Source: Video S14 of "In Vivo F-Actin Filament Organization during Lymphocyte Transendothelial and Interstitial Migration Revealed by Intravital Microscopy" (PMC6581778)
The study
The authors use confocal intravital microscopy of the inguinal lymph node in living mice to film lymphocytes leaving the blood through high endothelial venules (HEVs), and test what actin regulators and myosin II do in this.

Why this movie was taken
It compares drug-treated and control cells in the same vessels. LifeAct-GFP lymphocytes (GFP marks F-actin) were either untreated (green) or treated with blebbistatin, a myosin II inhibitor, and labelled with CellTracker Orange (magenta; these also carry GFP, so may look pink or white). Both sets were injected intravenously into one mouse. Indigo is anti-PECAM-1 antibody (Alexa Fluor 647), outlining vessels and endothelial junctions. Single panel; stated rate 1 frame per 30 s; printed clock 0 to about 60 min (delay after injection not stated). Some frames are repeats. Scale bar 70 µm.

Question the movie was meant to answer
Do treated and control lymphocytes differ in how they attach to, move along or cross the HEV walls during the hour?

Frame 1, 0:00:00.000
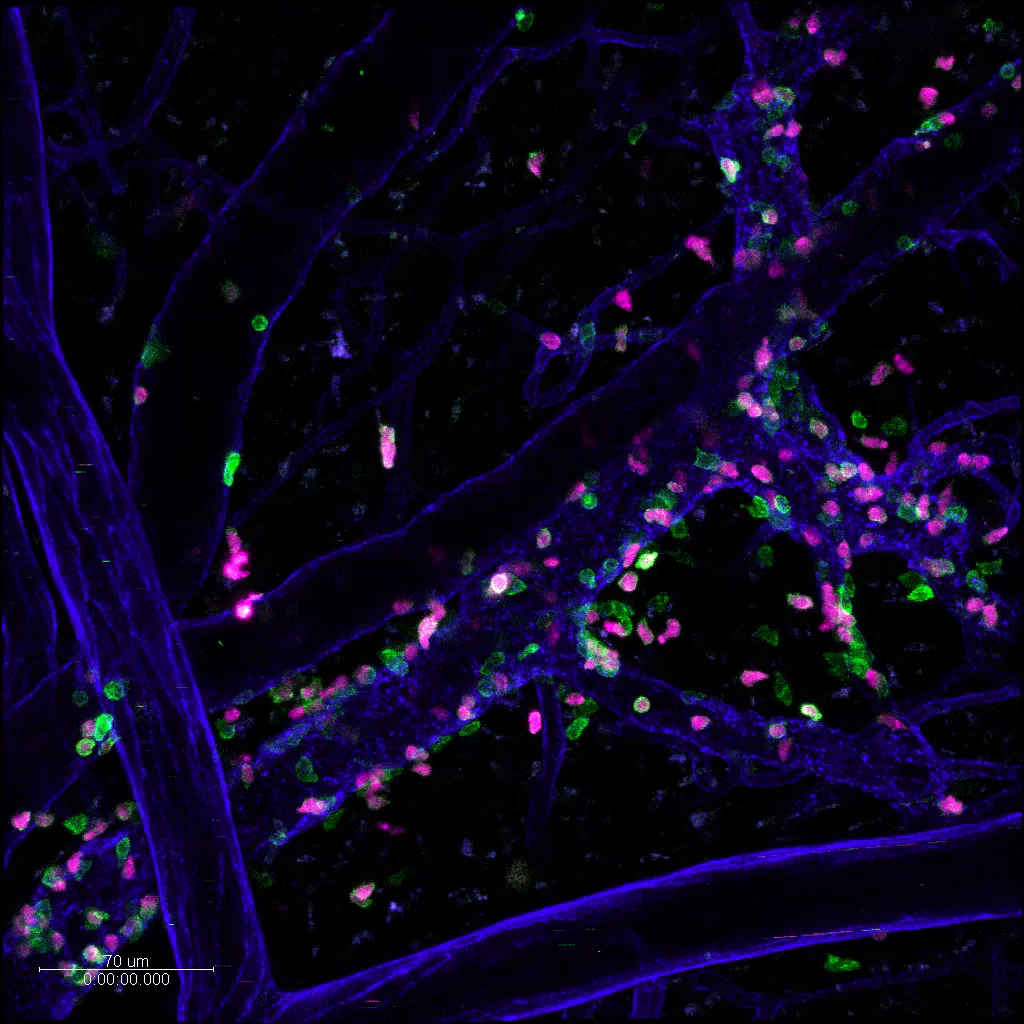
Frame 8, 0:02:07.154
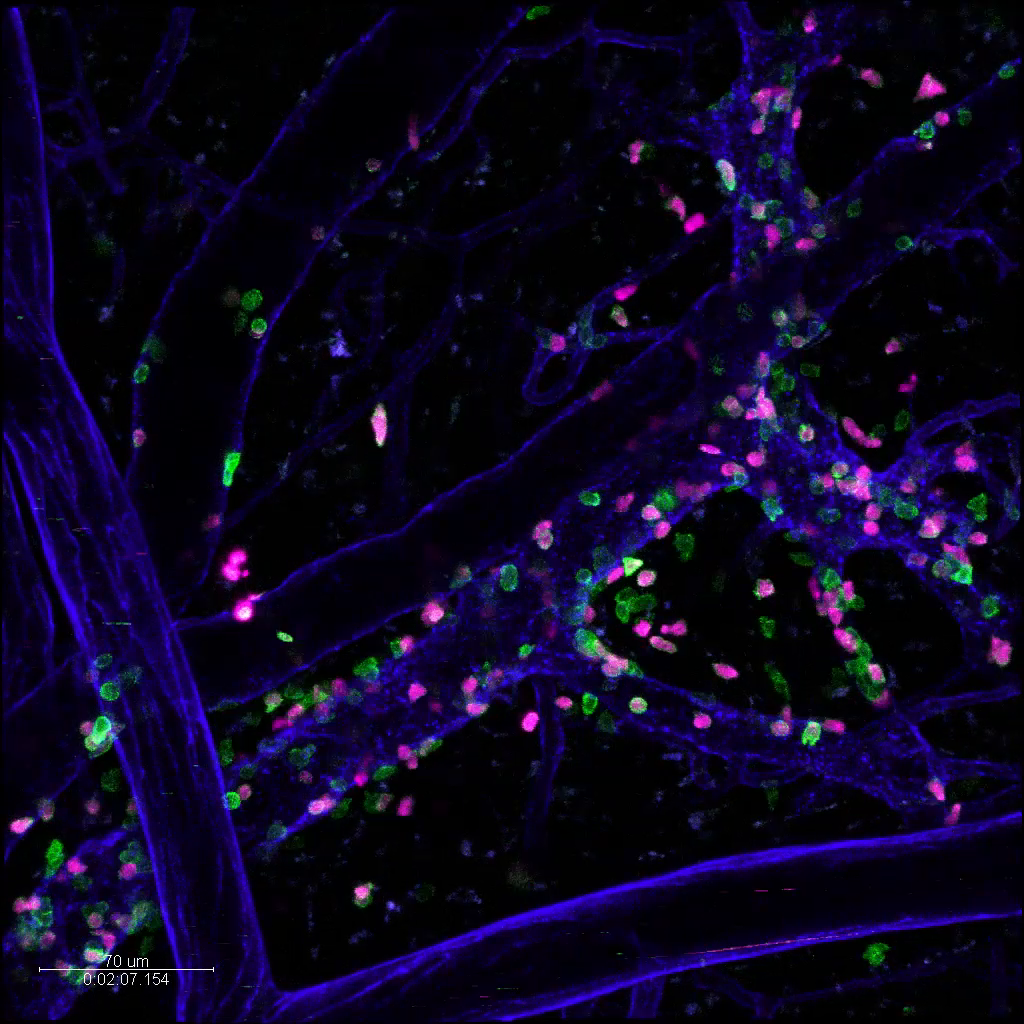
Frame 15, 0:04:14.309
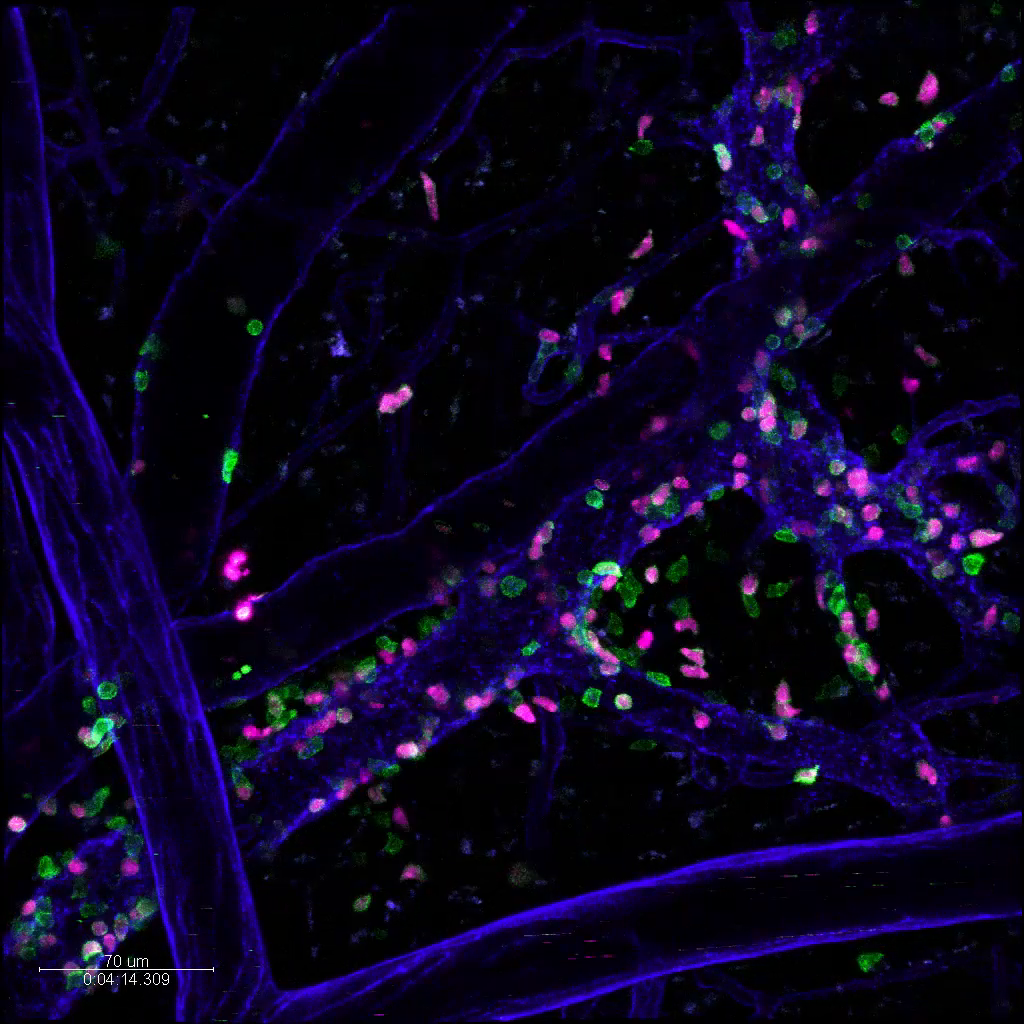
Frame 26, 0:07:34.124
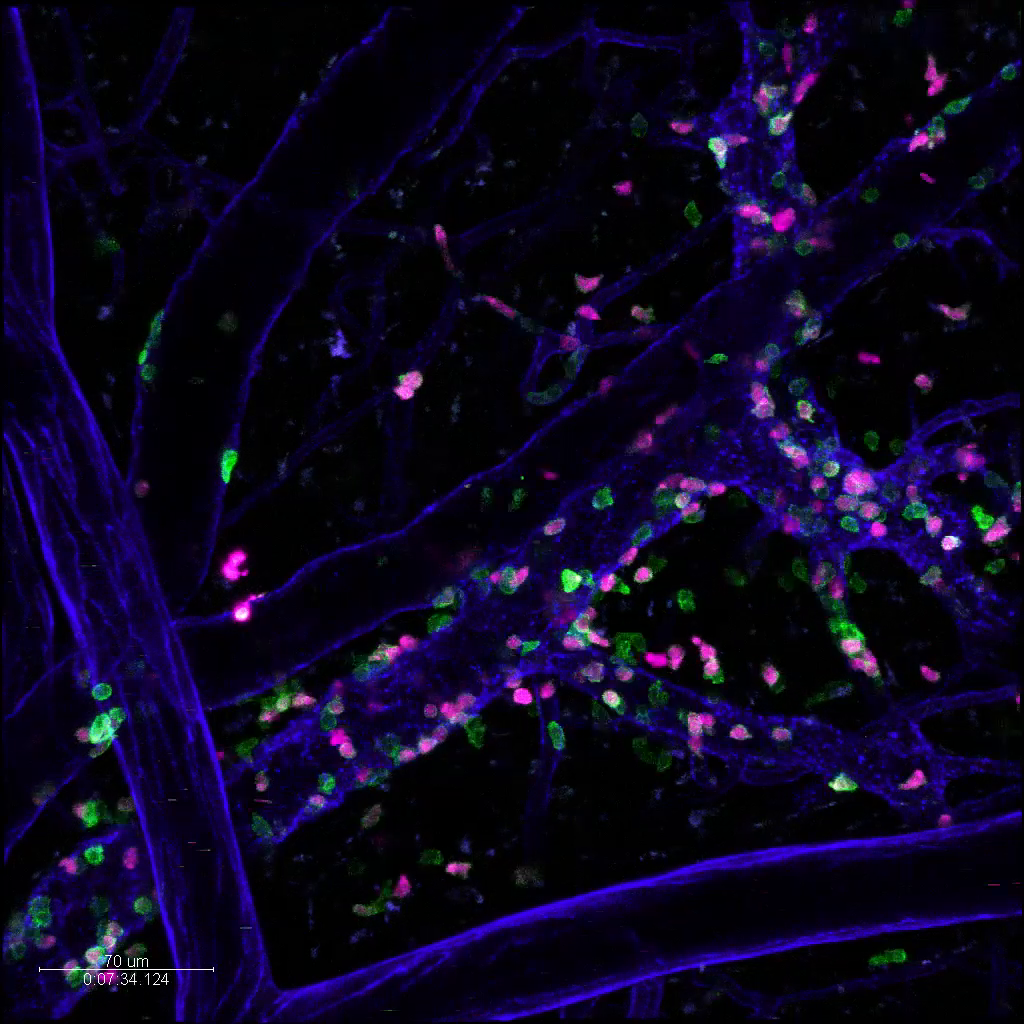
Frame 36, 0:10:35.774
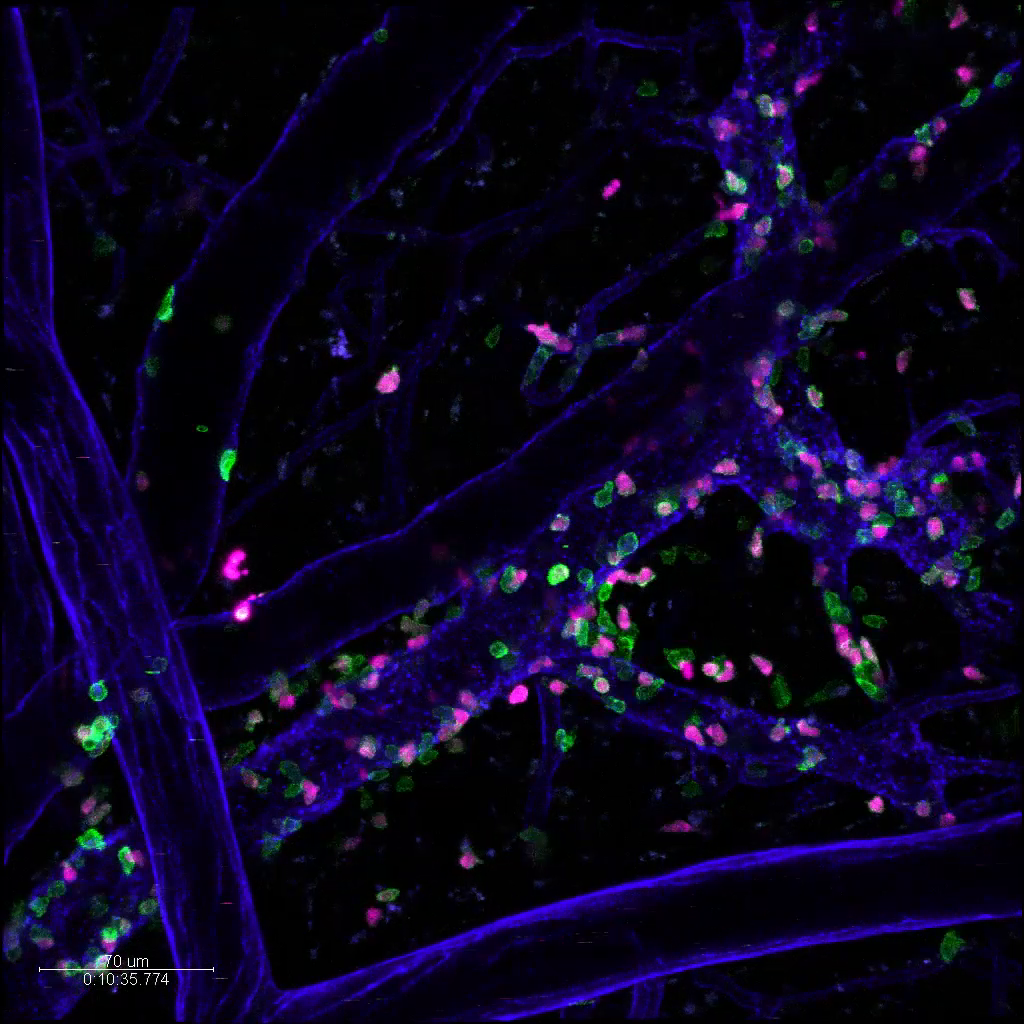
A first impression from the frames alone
A GFP-bright cell leaves the loop-facing wall, crosses into the trunk outline, returns to nearly the same spot and stays there for over half an hour. Seen: one unusually GFP-bright cell sits on the loop-facing PECAM-1 edge at the start. It moves inward over the trunk, reaching roughly 45 µm from its start by about 15 min, then turns back. By about 27 min it is within a few micrometres of its starting place. It stays there, changing shape and lying slightly on the tissue side of the wall, until the last frame. The notes describe only the return leg and read it as crawling before exit, without linking the three phases. Inference: the site may be preferred (an exit pocket, a chemokine or stromal contact). The cell could have searched the luminal wall and come back to a known gap, or patrolled the outer sheath. Its brightness makes identity fairly secure, but sampling gaps and overlap with neighbours leave some doubt.

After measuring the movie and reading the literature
One lymphocyte loops over a venule and returns
In one movie, a single lymphocyte lying just outside a lymph-node venule moved across the vessel's flattened outline and back to within a few micrometres of its start in about 27 minutes, then lingered there; whether it passed around the vessel wall or through it cannot be seen.

What cannot be settled comes first. The movie is a flattened projection without depth or a sheath marker, so the route of this cell (around the vessel or through its wall) is untested, and so is any preference for its site. Everything below concerns one cell in one movie.

The observation holds. After removing repeated images (132 unique of 200), one unusually GFP-bright lymphocyte can be followed for the full hour. Its outline overlaps itself in all 131 successive pairs; where neighbours merge with it, at about frames 67-82, identity rests on following it by eye. Corrected for drift, it moves 47 um from its start by 15 min, turns, is 4 um from its start at 27 min, and then stays within about 13 um to the end.

One correction matters for the biology. At the start the cell is about 4 um outside the PECAM-1 outline, not on it. It crosses inward at about frame 13, reaches about 21 um inside, and comes out at about frame 85. So the film does not show a cell in the blood looking for its first exit. It also has an orange core and may be a weakly labelled drug-treated cell (inferred).

The simplest reading is crawling outside the endothelium, in or beside the perivascular channel. Choe et al. report that over half of lymphocytes crawl 50-350 um there and stay 21-30 min in wild-type mice. This cell's path of about 108 um fits. Its median speed, 3.5 um/min, is below their means for B (4.1) and T cells (5.3). Re-entry into the lumen and a second exit remains possible: the cell flattens along the inner side of the PECAM line at frames 14-17 and the wall looks kinked afterwards. Late on it lies up to 10.7 um outside, perhaps beyond the sheath.

The preferred-site idea is not established. An open-plane shuffle makes such a return rare (0.45%), but the real space is confined and the cell was chosen because it returned. Automatic tracking found 0 returns in 37 excursions here and 0 in 28 in three sister movies, with 0 of 130 tracks going from outside to deep inside. These counts speak against a common behaviour, but weakly, because the tracker also broke the named cell's track.

The parts of the source paper examined (Figs 4, 6, 7; text and supplement by search) describe pockets and repeated transmigrations, not a loop. The finding is real as an observation, best read as a single example of known post-luminal searching. The original z-stack would show whether the cell passed through or around the endothelium.

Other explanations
1) Reverse transendothelial migration, luminal crawl and second exit, about 20%. For: starts outside; crescent at the crossing; kinked wall. Against: needs two endothelial crossings. A PECAM pore cannot be judged, because magenta also fills the blue channel. 2) Endothelial pocket or movement within the wall, about 10%. For: pockets are common here (Fig 4E). Against: pockets are local, the excursion is 47 um. 3) Different cells linked, about 3%. For: core R/G dips from 0.82 to 0.52 over the trunk and is then 0.72, and masks merge at frames 67-82. Against: unbroken overlap and by-eye continuity. 4) Stage drift: excluded (about 6 px against 117 px of motion). 5) Chance return, a question separate from the route: reshuffling its own steps and turns in an open plane gives return within 6 um in 0.45% of runs with at least 30 um excursion. That speaks against an unconfined walk, but it ignores confinement and the choice of this cell because it returned, so it does not demonstrate homing.

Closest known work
PMC9715433 (Choe 2021; opened in part) is the nearest: lymphocytes crawl 50-350 um in the perivascular channel, apparently searching for exits; trans-EC and trans-FRC hot spots; PNAd blocking makes T cells detour. Same: path length, long stay near the wall, similar but slower speed. Differs, and all that is left as new: one cell that leaves a spot outside the wall, crosses the vessel outline and returns to it; I saw no such cell in the parts read, and its track plots (Fig S5E) were not viewed. Theirs is 3D with the sheath labelled. PMC6581778 (source; opened): pockets and multi-step exit, no returns found. PMC4504024 and PMC8284598 (search abstracts only): neutrophil reverse transendothelial migration; relevant only to rival 1.

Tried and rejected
Automatic tracking: 139 long tracks, 37 with at least 25 um excursion, 0 returning within 8 um. Not a usable rate, since the positive control fails: the tracker splits the named cell (frames 1-63, 70-200). Outside-to-deep-inside search: 6 of 139 tracks, the first being the named cell (against 11 inside-to-outside). The other 5 were not validated; the one viewed (track 17) lies by a small side vessel among similar cells and gives no clear second case. The same test gave 0 of 130 in S13, S15 and S16, with 8 inside-to-outside. PECAM gap test (B minus R) abandoned because orange cells mask the blue channel. Scripts in checks failed or returned nothing. Literature searches: checks.

